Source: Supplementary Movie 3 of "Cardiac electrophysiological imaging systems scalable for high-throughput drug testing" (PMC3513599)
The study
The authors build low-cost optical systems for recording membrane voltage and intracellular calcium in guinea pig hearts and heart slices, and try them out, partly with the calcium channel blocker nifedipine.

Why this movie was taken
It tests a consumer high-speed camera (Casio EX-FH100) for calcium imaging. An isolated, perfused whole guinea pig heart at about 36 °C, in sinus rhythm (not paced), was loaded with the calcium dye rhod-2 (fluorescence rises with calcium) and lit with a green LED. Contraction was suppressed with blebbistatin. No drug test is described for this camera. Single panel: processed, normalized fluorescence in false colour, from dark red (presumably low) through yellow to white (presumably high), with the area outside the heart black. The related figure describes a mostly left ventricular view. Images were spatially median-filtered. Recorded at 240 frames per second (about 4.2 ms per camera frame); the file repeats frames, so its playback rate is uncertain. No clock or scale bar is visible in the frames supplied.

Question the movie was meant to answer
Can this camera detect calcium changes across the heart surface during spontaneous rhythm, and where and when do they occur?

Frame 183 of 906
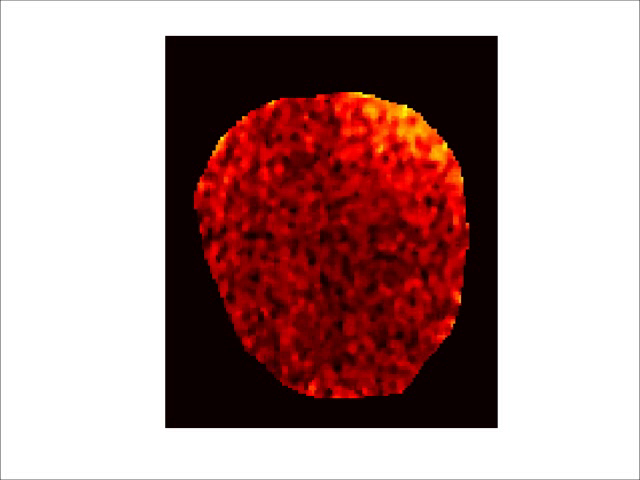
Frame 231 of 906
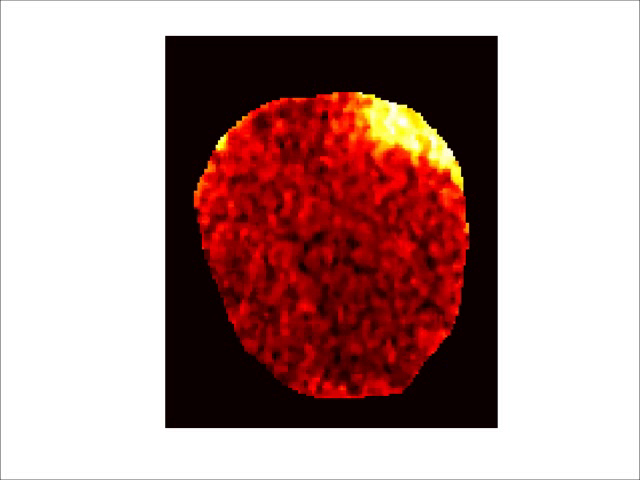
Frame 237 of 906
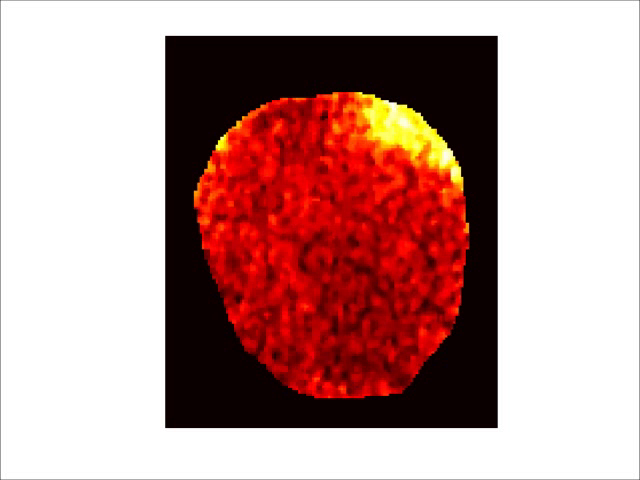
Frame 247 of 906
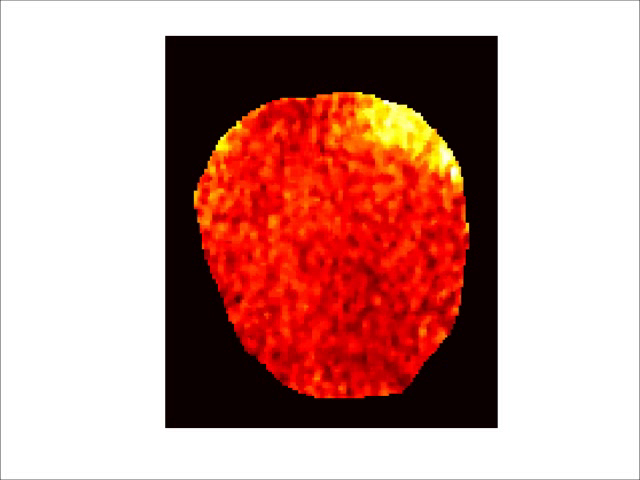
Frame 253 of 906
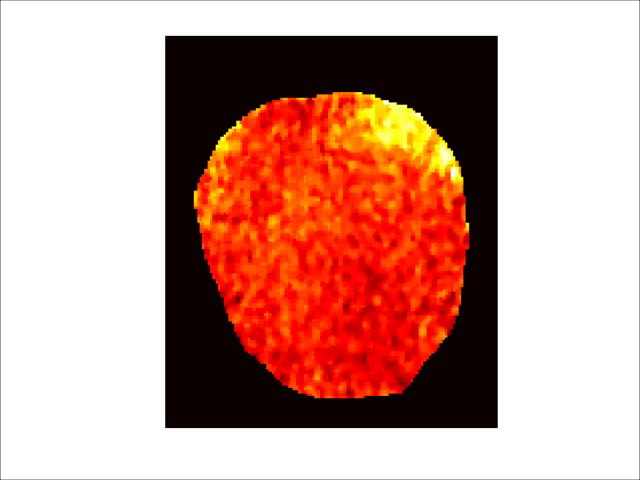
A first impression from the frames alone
One field of view gives an atrium-to-ventricle calcium interval on each beat. Seen: the basal patch is near its maximum while the ventricle is still low (207-231 and 748-771). The ventricle then rises broadly without spreading from the patch, and both events recur about 540 file frames apart. Earlier measurement put the lead at about 60 ms at half-rise in both beats. Inference: the camera may capture a surrogate of atrioventricular conduction time without an ECG. The background does not mention this, yet it would suit a calcium channel blocker study because nodal conduction depends on L-type current. Chamber identity and the nodal origin of the delay are not shown directly.

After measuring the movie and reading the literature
Optical atrium-to-ventricle delay seen on every heartbeat
In calcium movies of one guinea pig heart beating in its own rhythm, a small patch at the top that is very probably atrium lights up about 55-63 thousandths of a second before the ventricle on every beat measured, which is the ordinary atrium-to-ventricle delay seen with a consumer camera.

What cannot be tested comes first: these files hold no ECG, atrial pacing or nodal drug recording, so the proposal that the interval tracks AV nodal conduction, or could serve a calcium channel blocker assay, stays untested.

The observation itself is sound. In Movie 3 the basal patch reaches half-rise 62.8 and 59.0 ms before the ventricle on 2 of 2 beats. Blocks rise either at about 140-170 ms or at 200-230 ms, with about five between, and the ventricle finishes within about 10 ms, so excitation does not sweep out of the patch. The unprocessed file of the same heart shows the lead on 5 of 5 beats: 11.17 file frames, SD 0.32, about 55-56 ms on an inferred scale. Six control boxes lead by -0.17 to +0.86 frame, including one just as dim as the patch, so normalisation or dim edges do not explain it. The two files disagree by several ms and the value rises with threshold: 55-63 ms is an honest range. Three early blocks on the left edge in Movie 3 remain unexplained.

Chamber identity is supported by another heart. With the ventricle paced at the apex, the patch in the matching position keeps its own interval of about 64 file frames (5 of 5) while the ventricle follows at 40 (8 of 8), and their relation drifts. The border between the two rhythms is sharp. That is what atrium does during ventricular pacing without 1:1 retrograde conduction; with 6 patch beats a fixed longer ratio cannot be formally excluded. The identification carries to Movie 3 by position, not anatomy.

Movie 1 images voltage and calcium together. On its single beat the atrial-to-ventricular interval is 12.7 frames in voltage and 12.0 in calcium. The difference is small but not zero, about 2-5 ms depending on threshold, and cruder methods gave +0.2 frame and about -1.3 frames with large scatter. So calcium timing followed electrical timing within about 5 ms in one beat of one heart, no more.

The source paper pictures the sequence in Fig. 4c and calls it wave spread; a search found no mention of atria or conduction. The nearest known work measures AV delay optically in zebrafish (PMC10969970), and isolated guinea pig hearts have had the same interval mapped with electrodes under a drug (PMC10267729). Observation confirmed, chamber reading well supported, surrogate idea untested, novelty low: this is ordinary physiology seen with cheap equipment.

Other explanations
(a) Normalisation, dim-edge or display artefact: against, lead is in the raw trace and an equally dim control box has none, and it recurs on another camera; about 1%.
(b) Early-activated ventricular base: against, muscle just below the patch leads by only 0.28 frame, activation does not spread out of the patch, and the matching region beats independently in the paced heart. Would need block at the border; about 3%.
(c) Atrial movement: against, blebbistatin, fast rise with slow decay on each beat, both dyes in Movie 1; not excluded by a motion measurement; about 3%. Scattered ventricular light does enter the patch (second hump in Movie 1 atrial voltage, low hump in Movie 5), affecting peak and decay more than upstroke.
(d) Different calcium release speed in the chambers making the lead: against, voltage lead is as long; contributes at most a few ms; about 1%.
(e) Most of the delay outside the node: not excluded by these movies; unlikely from established physiology.

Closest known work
NEAREST: PMC10969970 (opened in excerpts), zebrafish voltage and calcium imaging; AV delay measured beat by beat in larvae as activation time between atrial and ventricular regions, and used to test mutation and adrenergic stress. Same optical readout and use; differs in species.
PMC10267729 (opened in excerpts): isolated guinea pig heart; AV delay as left atrial against left ventricular activation, lengthened by a drug. Same species and quantity; electrodes, not dye.
PMC4161048 (opened in excerpts): voltage and calcium together in zebrafish; electrical delay at the AV canal, nifedipine and quinidine tested.
PMC7555812 (opened in excerpts): zebrafish calcium rises in atrium, then ventricle after a delay.
PMC10154624 (opened in excerpts): optical voltage mapping of rabbit AV node delay.
PMC5327492 (opened in excerpts): low-cost optical mapping in pig and rabbit; no AV interval in passages read.
LEFT AS NEW: only that a consumer camera with rhod-2 resolves the interval in an intact guinea pig heart.

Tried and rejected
Random small boxes for Movie 1 timing: missing voltage values, calcium SD up to 3.9 frames; replaced by a block bootstrap over fixed regions, and its result is reported. Reading Movie 4 as one file frame per camera frame gives a 387 ms cycle, against 455 ms in Fig. 4b, so its scale is inferred from the cycle and from Movie 6, where 40 frames = 200 ms. One-to-one retrograde conduction in the paced heart: rejected because the interval drifts. A regular longer conduction ratio such as 5:8 is not formally excluded by 6 patch beats, though the constant patch interval argues against it. Patch period in Movie 5: not measurable, only one complete event.

